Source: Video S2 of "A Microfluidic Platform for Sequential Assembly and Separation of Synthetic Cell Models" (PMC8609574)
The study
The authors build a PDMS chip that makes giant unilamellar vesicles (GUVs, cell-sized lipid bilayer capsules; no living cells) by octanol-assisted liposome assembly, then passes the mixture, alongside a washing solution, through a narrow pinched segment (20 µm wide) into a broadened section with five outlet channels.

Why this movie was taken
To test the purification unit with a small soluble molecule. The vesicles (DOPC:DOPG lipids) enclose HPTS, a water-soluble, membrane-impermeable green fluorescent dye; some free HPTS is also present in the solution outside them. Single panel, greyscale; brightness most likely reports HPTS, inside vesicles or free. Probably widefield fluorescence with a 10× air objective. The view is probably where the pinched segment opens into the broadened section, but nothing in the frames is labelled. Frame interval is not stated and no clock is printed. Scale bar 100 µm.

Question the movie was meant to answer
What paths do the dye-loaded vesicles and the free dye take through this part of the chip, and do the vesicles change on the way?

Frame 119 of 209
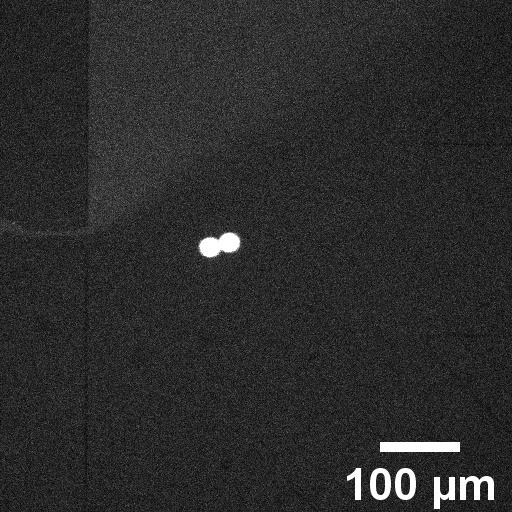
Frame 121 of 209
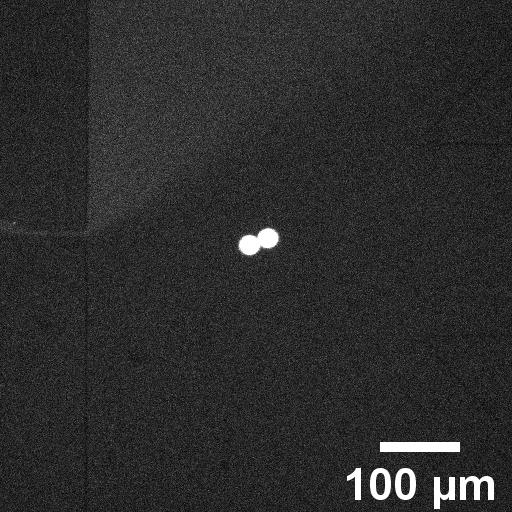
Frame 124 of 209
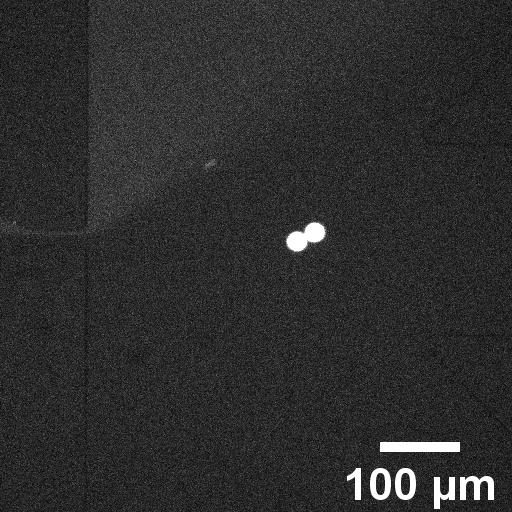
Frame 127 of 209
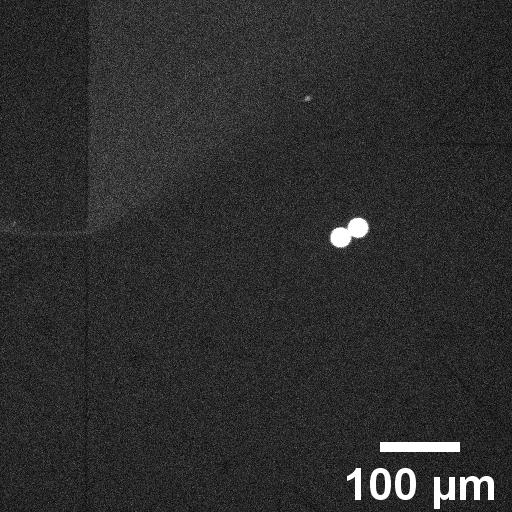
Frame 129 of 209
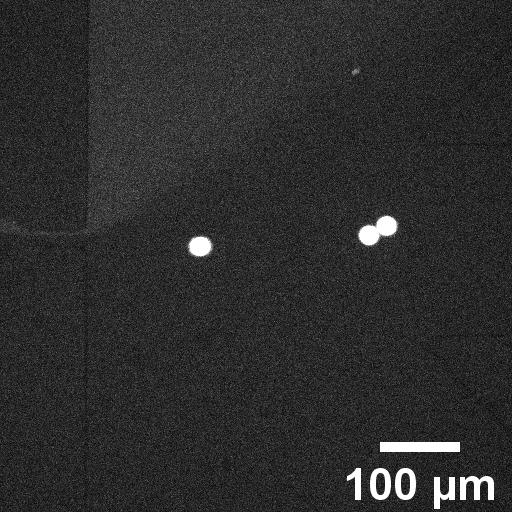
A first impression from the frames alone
A tilted GUV doublet slows and slips sideways away from the single-GUV path, as a hydrodynamically coupled pair would. Seen: at frame 119 the pair's midpoint is within a few µm of the single-GUV track. The gap then grows steadily, to roughly 10 µm, then 15, then 20+ µm farther from the dye side at matched distances. The pair advances about 18 µm per frame against 20-21 for singles, and drifts about 1.3-1.5 µm per frame toward the dye against roughly 3-4. Its axis is locked near 26-29° for about ten frames. A single GUV in view at the same time (frames 129-143) takes the usual track, so a flow change is a poor explanation. Because the offset grows after the pinch, it was not simply set there. Known: in shallow channels, particles that lag the fluid disturb each other's motion with dipole-like flow fields. An equal pair tilted toward one side should then move slower, drift to the opposite side and keep its angle. Inference: all three signs match, and the two velocity deficits are of similar size. Anisotropic drag on a tilted body near the floor would give similar signs. This could send clusters to a different position, or outlet, than single vesicles. It rests on one pair.

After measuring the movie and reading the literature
Close vesicle pair drifts off the single-vesicle path
One tilted pair of dye-filled vesicles, apparently touching, moved about 15% slower than single vesicles and slid up to about 22 µm sideways off their path, as expected for a two-ball body in a shallow channel, yet it headed for the same outlet.

One pair was counted, so cause is untested. Mirrored tilt, untilted contact, and fluid speed beside the pair could not be examined, and the only other movie has no touching pair.

What is seen is solid. Two vesicles leave the pinch in line, with a gap at frame 117; by frame 118 the rear has caught the front in the slowing flow. They travel about 25 µm apart, centre to centre, to the middle outlet. Published diameters of about 22-24.5 µm mean that a small gap rather than contact is possible.

The pair starts on the single-vesicle track and leaves it steadily, by 17.6 px (about 22 µm) at x=450, and moves 14-17% slower. None of 9 single vesicles does this: each, treated as the pair, stays within 3.1 px and has a speed ratio of 0.95-1.09. Threshold does not matter. A single vesicle in view at the same time is normal and the dye edge stays within its scatter, although a coarser fit hinted at a small move away from the pair's side. Spreading streamlines would carry the starting offset to 1.1 px, at most about 2.

The explanation is partly supported. A lagging, tilted pair should go slower and slide away from its tilt, as seen. A fit with an angle-independent slowing plus an angular part is twice as good as the dipole law alone. But the slip does not clearly vary with angle as either idea predicts: the backward part does not, and the sideways part does only after a correction. Dipole coupling and unequal drag have the same symmetry, so this pair cannot separate them. Lag is inferred from a smaller, faster vesicle; a GUV-sized fast object in Video S1 shows that size alone does not set speed.

The 'locked' tilt is mostly the flow's doing. The axis turns from 9 to 30 degrees as the flow decelerates, then eases back. Strain predicts this with r=0.78, but poorly near the outlet.

Separated vesicles do not confirm long-range coupling: the 33 px pair in Video S1 has a slow rear but a fast front member.

The pair stays in the singles' outlet, so sorting is not shown. The source paper shows only separated vesicles in Figs 1-5, S3 and S5 and its text does not mention the effect. The nearest paper opened, PMC6394751, covers rigid dumbbells in shallow channels; the vesicle pair in an expanding flow is a new case of that kind.

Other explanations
Pure far-field dipole: right signs and order, but rms doubles, two amplitudes are needed, and angular dependence is not shown. About 20% alone.

Extra friction or a different height for the pair: could give the angle-independent slowing; a sideways slip would still need tilt. Height cannot be seen. About 25% as a contributor.

Flow change: simultaneous single normal, dye edge within scatter in the finer fit. Under 3%.

Different starting streamline: predicts at most about 2 px. Under 3%. The fan correction at the pair's displaced position is extrapolated beyond the singles, so late sideways deficits are less certain.

Unequal vesicles: fitted radii 10.7-11.0 px for both. Unlikely.

Saturation or threshold bias: rejected.

Adhesion or hemifusion: cannot be excluded and not needed. Spacing rises to 21.8 px at frame 135 where flow accelerates (one frame). True contact is itself uncertain: the paper gives GUV diameters of 23.3-24.5 µm and mostly about 22 µm in Fig. 5B, so a gap of up to about 3 µm is possible.

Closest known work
PMC6394751 (opened; Bet et al. 2018). Same: orientation-dependent resistance of a two-disc dumbbell in a shallow channel, with a dipolar disturbance flow; it cites earlier work on confined droplets, connected discs and fibres. Differs: rigid, strongly confined, mostly asymmetric dumbbells in uniform flow, studied for alignment time; the passages read do not report sideways drift of an equal pair. What is left as new is only the case: two soft, equal vesicles meeting by chance in an expanding flow. The cited droplet, disc and fibre papers were not opened; that tilted pairs and fibres drift sideways in them is recalled, not checked.
Not opened, seen only as search openings: PMC13118485 (microsphere clusters in deterministic lateral displacement), PMC5002493 (pinched-flow simulation of cells), PMC10444761 (Brownian pairs in quasi-2D fluids). No GUV-pair version was found in the 10 searches made.

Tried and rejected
Gap dependence: the frame 203/205 pair (48 px gap at frame 208) is 5-7% slow at both members, but singles themselves vary by up to 5-9%, and rear vesicle 203 and the one behind were already 3-5% slow; only suggestive. Pairs over 100 px apart show nothing consistent. Video S1's 33 px pair has a slow rear member (16.0) but a front (18.8) among the fastest of the singles (16.8-19.4 px/frame at x=330), against a symmetric dipole slowing. Fluid tracers: automatic search drowned in noise; a brightest-spot search recovers dye-side particles, none near the pair. Angular dependence of the slip: not shown. Octanol droplet pairs in Video S1 were not measured because the droplets follow many different paths and have no common single track.

